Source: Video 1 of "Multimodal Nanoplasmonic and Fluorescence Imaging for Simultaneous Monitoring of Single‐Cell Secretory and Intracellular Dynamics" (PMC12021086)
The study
The authors build a microscope that images single living cells on a gold nanohole sensor, combining label-free detection of secreted molecules with fluorescence imaging of the cell interior.

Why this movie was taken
It is the bright-field view from the first application. One B2A2 cell (rat IgM-secreting hybridoma), stained with dyes for nucleus, Golgi and ATP that are not shown here, sits in an open-top PDMS microwell (sensing wells are 150 µm wide) on a sensor coated with anti-IgM antibody. Greyscale, single panel, transmitted light, 40X water-dipping objective. Molecules binding the sensor can change local pixel brightness. The solid white outline is the cell boundary found by deep-learning segmentation; the dashed white circle is not explained, and may be the well mask used for analysis. One frame every 15 min, 25 frames, printed clock 0 to 360 min. No scale bar.

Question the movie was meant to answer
Do the cell's size, shape and position, and the sensor surface around it, change over time, and if so how?

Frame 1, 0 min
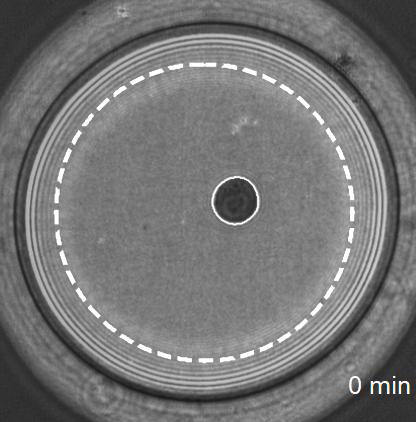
A single B2A2 hybridoma, an antibody-secreting lymphoid cell fused to a myeloma partner for endless growth, has a PDMS microwell to itself. Cells of this type make IgM heavy, light and J chains in the endoplasmic reticulum, assemble them mostly into pentamers, finish their sugars in the Golgi and release them continuously by vesicle fusion, at a steady cost in ATP. IgM leaving this cell should diffuse through the well and be captured by anti-IgM on the gold nanoholes, where binding shifts light transmission. The experiment asks whether the cell stays healthy and in place, grows, changes shape or divides while it secretes, and whether the floor around it changes.

At the start the cell is rounded, with a smooth, nearly circular edge and no visible protrusions or blebs, as expected for a suspension-type lymphoid cell that grips the surface weakly. It is about 20 µm across if the ringed floor is the 150 µm well, so it is probably a large, intact cell, though shape alone cannot prove viability or cell-cycle stage. It looks dark, probably because it scatters and refracts light away from the objective. The nearby sensor is fairly even, with no halo of captured product evident, so this frame serves as the baseline.

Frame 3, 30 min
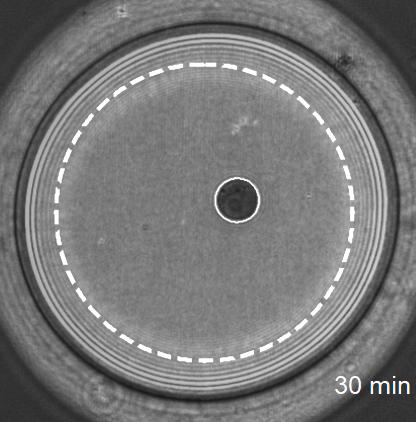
The cell stays whole and nearly in place, but its projected outline tightens in small steps over the 30 minutes, losing about 5% of its diameter and roughly 10% of its area. It also becomes slightly rounder, and its centre moves by only about 1 µm on the assumed scale. That is a nudge of a weakly held cell, with no sign of crawling or protrusions.

The shrinkage could reflect water loss if medium in the open well becomes more concentrated, or a slightly spread cell pulling in its contact with the sensor as cortical actomyosin tension rounds it up. These are guesses, and small specks on the floor also change sharpness, so focus drift may contribute. Small dark spots become clearer inside the cell, but they cannot be assigned to an organelle. The smooth edge, without blebs, gives no sign of apoptosis.

The sensor nearby shows no clear halo. IgM may still be binding below what the eye can detect here.

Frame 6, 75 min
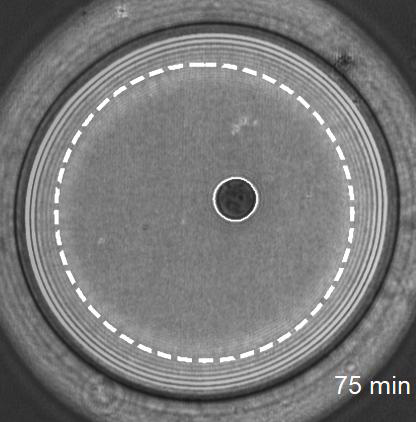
The cell keeps tightening, but more slowly: its projected area falls another 4 to 5%, about 2% in diameter, to its smallest value yet, some 14% below the start. The slowing fits a cell that is finishing its settling and rounding up under cortical tension, or one whose ion transport is checking a loss of water, though slow concentration of the medium is not excluded. Floor specks look much the same from 30 to 75 min, so focus drift explains little of this step.

The cell's centre drifts by just under 1 µm on the assumed scale, in small steps and with no protrusion leading the way, so a loosely held cell is probably being jostled. The dark spots inside it are arranged differently, which could mean moving organelles or slow rolling of the whole cell.

The sensor begins to darken right beside the cell by 60 to 75 min, by about 3% and fading within a third of a cell diameter, while the distant floor stays steady. This is where the first secreted IgM should be caught, and the study's companion secretion map of this cell shows a thin ring of bound product at 75 min. In this view alone, diffraction around the cell could hide or mimic so narrow a rim.

The edge stays smooth, with no furrow or blebs, so neither cytokinesis nor apoptosis is visible.

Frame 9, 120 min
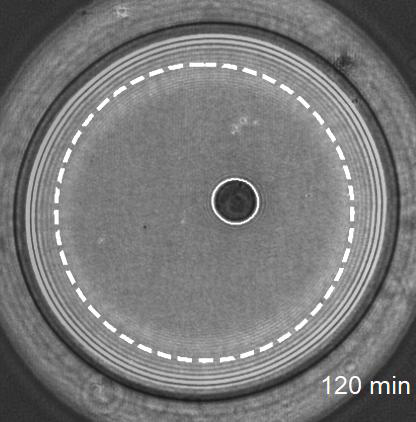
The cell is now secreting enough IgM, probably, to mark the sensor around it: the floor beside the outline darkens from about 3% to 6% below its early brightness, and the shade reaches out to roughly 0.6 of a cell diameter, well past the narrow diffraction fringes. Distant floor does not darken with it. Captured antibody is the likeliest cause, though brightness alone does not identify IgM.

The cell's outline also widens again, by roughly 5% in diameter and 10% in area, mostly over the last 30 minutes, regaining about two thirds of what it had lost. If this were a sphere truly enlarging, its volume would rise about 15% in 45 minutes, too fast for ordinary growth by protein synthesis in a cell that doubles over many hours. Water uptake or slight flattening onto the sensor are possible. Animal cells, including lymphoid lines, swell by about 10 to 20% in early mitosis [PMC6534395], but no furrow appears and the companion nuclear-dye recording shows an intact interphase-like nucleus, which argues against it.

Focus drift may add to the widening: between 90 and 120 min a dark floor speck sharpens to a point and fringes strengthen around the cell. About 4% of the area had already returned at 90 min, before that change.

The cell shifts about 1 µm and stays round and smooth, without protrusions or blebs.

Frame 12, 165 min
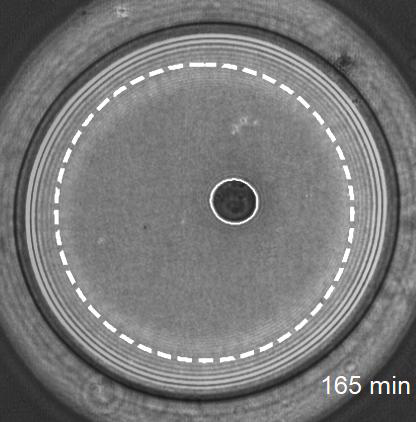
The shade on the sensor keeps building while the cell holds its size: the floor beside it falls from about 6% to 9% below its early brightness, and the shade now reaches roughly three quarters of a cell diameter. The cell's projected area stays within about 2% of its 120 min value, so a widening outline cannot produce this. Steady secretion and capture of IgM fits best.

The floor specks keep the sharpened look they had at 120 min, so focus sits at the same shifted plane and these frames cannot show how much of the earlier widening was optical. A small real gain in volume or slight flattening remains possible.

The cell is faintly oval, about 5% longer than wide, close to segmentation error and no evidence of division without a furrow. Its centre shifts only about half a micrometre on the assumed scale.

The interior rearranges as the cell rocks. A large rounded body lies off-centre, and the companion nuclear-dye recording identifies it as the nucleus; it swings by about 50° around the cell's centre by 135 min and back by 165 min. The stained Golgi, in its own recording, turns the same way, so the whole cell probably rocks on the surface, although nucleus and Golgi could move as a unit within it. The edge shows no blebs.

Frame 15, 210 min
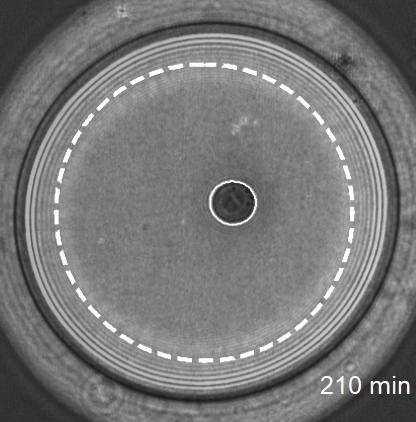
The cell is probably still loading the nearby sensor with IgM at a steady pace. The floor beside it is now about 11% darker than at the start, and the diffuse shade reaches roughly one cell diameter beyond its edge; the darkening summed over the floor grows by about as much as in each of the two preceding 45-minute spans. Free IgM should diffuse this far in seconds, so a shade that spreads over tens of minutes fits bound antibody accumulating, with sites nearest the source filling first.

The shade looks stronger on the side toward the nearer well wall, and the cell's own movement explains much of that. The cell slips by under 1 µm away from that wall, while the shade stays centred where it was, leaving more of it exposed on that side. A shadow would have moved with the cell.

The cell stays slightly oval. Its area falls about 3% between 165 and 180 min, just as the floor specks lose their sharpened look, so focus probably set part of its earlier width; it still remains about 8% larger than at 75 min. A pale oblique streak appears inside, and the companion nuclear-dye recording places it along the edge of the nucleus facing the nearer wall. The nucleus and Golgi turn together by about 50°, as a slow roll of the cell would do. Without a furrow or blebs, neither cytokinesis nor apoptosis is visible.

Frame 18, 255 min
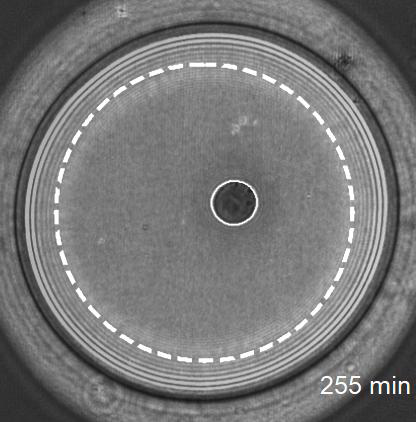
The cell goes on adding to the shade, so capture of IgM probably continues at a similar pace. The darkening summed over the floor grows by another quarter in 45 minutes, and the shade spreads to slightly more than one cell diameter beyond the edge. Most of the gain now comes away from the cell: the floor right beside it deepens only from about 11% to 12%, while floor half a cell diameter out is still darkening readily. Binding sites nearest the cell may be filling up, although the sensor's brightness could also respond less at high loading. The shade survives a focus change at 255 min, when the floor specks turn ring-like again, so focus does not account for it.

The cell's centre moves about half a micrometre back toward the nearer well wall, and the shade does not follow, as expected if product stays bound to the coating. The cell holds its area within about 3%, still round to faintly oval. The pale streak along the nuclear edge softens, probably with defocus, since the nucleus in the companion recording keeps nearly the same place. No furrow, blebs or protrusions appear, so the cell shows no visible division, apoptosis or crawling.

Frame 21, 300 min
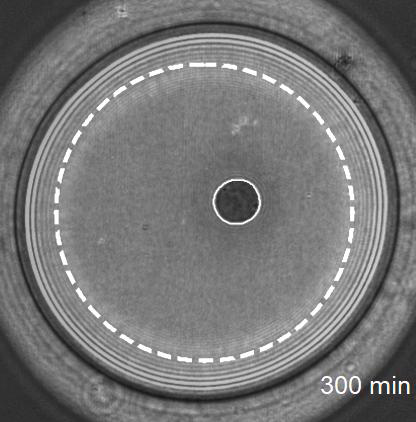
The cell shifts about 1 µm toward the nearer well wall on the assumed scale, mostly between 270 and 285 min, and the shade on the sensor stays where it is, its centre moving by only about 0.1 µm. That separates bound product from a shadow, which would travel with the cell, and it supports IgM held on the anti-IgM coating.

The shade still grows, by about a fifth in total over these 45 minutes. The floor right beside the cell barely changes, at about 12% below its early brightness, while floor half a cell diameter away deepens from about 6% to 8%. This is the pattern expected if the nearest binding sites are close to full and newly secreted IgM is caught farther out, though a flattening sensor response could contribute.

The cell's outline is widest at 285 min, about 6% larger in area than at 255 min, when floor specks blur and fringes strengthen. It drops back by about 2% at 300 min as the specks return to their earlier look, so focus explains part of the rise; the remaining 3 to 4% is too close to segmentation error to call swelling. Dark spots near the edge facing the wall also change position, which fits a small roll of a weakly attached cell, though organelle movement could do the same. No protrusion suggests active crawling, and no furrow or blebs appear.

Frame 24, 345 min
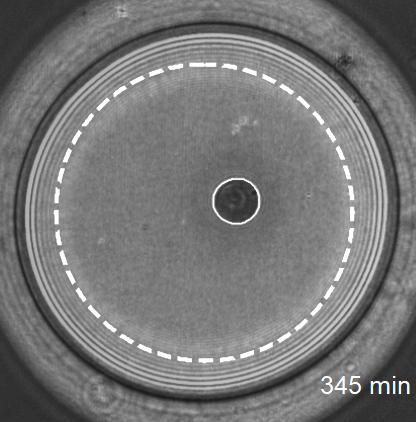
The cell turns its nucleus toward a new side while it stays intact and keeps its volume. A pale curved band becomes visible by 315 min and is clearer at 330 and 345 min, and the companion nuclear-dye recording places it along the edge of the nucleus. The nucleus swings by about 60° around the cell's centre in these 45 minutes and the stained Golgi turns by a similar angle, keeping to the opposite side. Dark spots near the edge facing the nearer well wall also shift. A roll of the loosely held cell explains all three most simply, although nucleus and Golgi could be turning together inside it.

The outline lengthens to roughly 10% longer than wide at 330 min, then is nearly round again at 345 min with almost the same area. A brief deformation, the roll or segmentation error could explain this, but with no furrow and a single nucleus it is not a division. No blebs or protrusions appear, and the cell's centre ends within about 1 µm of its 300 min position on the assumed scale.

The shade on the sensor keeps widening. Floor half a cell diameter out darkens from about 8% to between 9 and 10%, while floor next to the cell scarcely changes. The total gain is somewhat smaller than in the preceding 45 minutes, which could mean slower secretion, fewer free sites nearby or a less responsive sensor.

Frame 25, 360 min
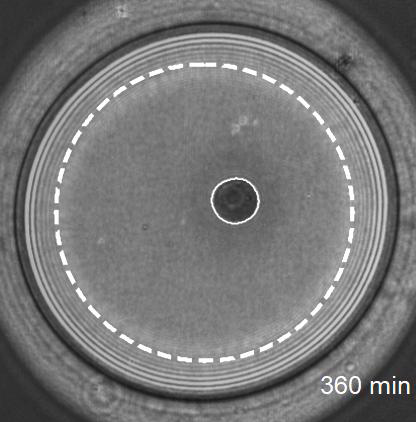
The cell ends the six hours intact and undivided, with its area within about 1% of the 345 min value. Its centre slips about half a micrometre away from the nearer well wall on the assumed scale, partly undoing the earlier shift, as expected for passive jostling. The pale band inside fades into a complete rounded contour, the outline of the nucleus, which keeps nearly the same place in the companion nuclear-dye recording. Focus probably sets how bright its edge looks.

The shade around the cell still creeps outward in this last step and now reaches about one and a quarter cell diameters beyond the edge, with the floor closest to the cell about 13% darker than at the start. It has widened and deepened at every stage since about 75 min while staying centred on one place as the cell wobbled by up to 2 µm. Retained IgM explains this far better than shading by the cell, although this view does not identify the molecule.

Over the whole movie, the cell's early narrowing and later widening roughly cancel, leaving no convincing net growth. Hybridomas commonly take about half a day or more to divide, so six hours without a furrow is unremarkable. The absence of blebs or collapse, together with continuing accumulation around it, fits a living, secreting cell but does not prove it.

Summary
A B2A2 hybridoma assembles IgM in its endoplasmic reticulum, finishes it in the Golgi and secretes it. Anti-IgM on the gold nanoholes should capture that IgM close to its source, and binding changes the light transmitted there, as in earlier work with a similar sensor [PMC10365996]. The cell stayed single, rounded and smooth-edged throughout. Its projected area fell by about 14% by 75 min, recovered to within about 5% of the start by 120 min and ended within about 2% of it, with focus changes contributing. The cell wobbled by up to about 2 µm on the assumed scale and finished almost where it began. The sensor began to darken beside it by 60 to 75 min, and the shade then grew at every stage. It reached about 0.6 of a cell diameter beyond the edge at 120 min, 0.9 at 210 min and 1.25 at 360 min. Its total rose at a nearly steady pace to about 300 min, then somewhat more slowly, while the floor closest to the cell levelled off at about 12 to 13% darker. IgM capture is the likeliest cause. No furrow, blebs or protrusions appeared.

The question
The movie answers most of this. For the cell, size dips and recovers, shape stays round to faintly oval, and position barely changes, with no net growth or visible division. The sensor does change, locally and cumulatively. Three things argue against an optical artefact: the distant floor stays nearly constant, the shade persists through several focus changes, and its centre stays put while the cell moves back and forth, so it is not a shadow. The study's companion secretion map of the same cell shows the same spreading ring, although it is drawn from the same kind of signal. The near-steady growth resembles the linear profile that dominates among hybridomas secreting IgG on a similar sensor [PMC10365996]. Brightness alone identifies neither IgM nor an absolute secretion rate.

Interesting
1. The shade flattens beside the cell while it keeps spreading outward. The nearest anti-IgM sites may be filling, so later IgM is caught farther away, or the sensor may respond less at high loading. The pattern is fairly certain; the cause is open. Adding a known dose of IgM afterwards and comparing the response near and far from the cell would separate these.

2. The shade is slightly stronger toward the nearer well wall, by roughly 20% at 210 min. Much of that reflects the cell slipping the other way, but its centre remains about 1 µm on that side of the cell at the end. In the companion recordings the Golgi faces roughly that side for much of the movie, so secretion may be weakly polarised; uneven coating or illumination could do the same. Confidence is low. Mapping the shade against Golgi position in many cells, with secretion-blocked controls, would test it.

3. The cell rocks in place. Its nucleus and Golgi, on opposite sides in the companion recordings, swing together by 50 to 60° at several stages, while the cell returns almost to its starting place. A loosely resting cell that rolls fits best, and weak tethering by surface IgM on the coating is a guess. Comparing rolling and displacement under gentle flow on anti-IgM and irrelevant-antibody coatings would test it.

4. The area dip reverses within about two hours. Focus explains only part, since the cell was still about 8% larger at 210 min than at 75 min after the sharpened focus had passed. Volume regulation or changing contact with the floor are possible. Confidence is low; confocal stacks with a membrane dye would decide.

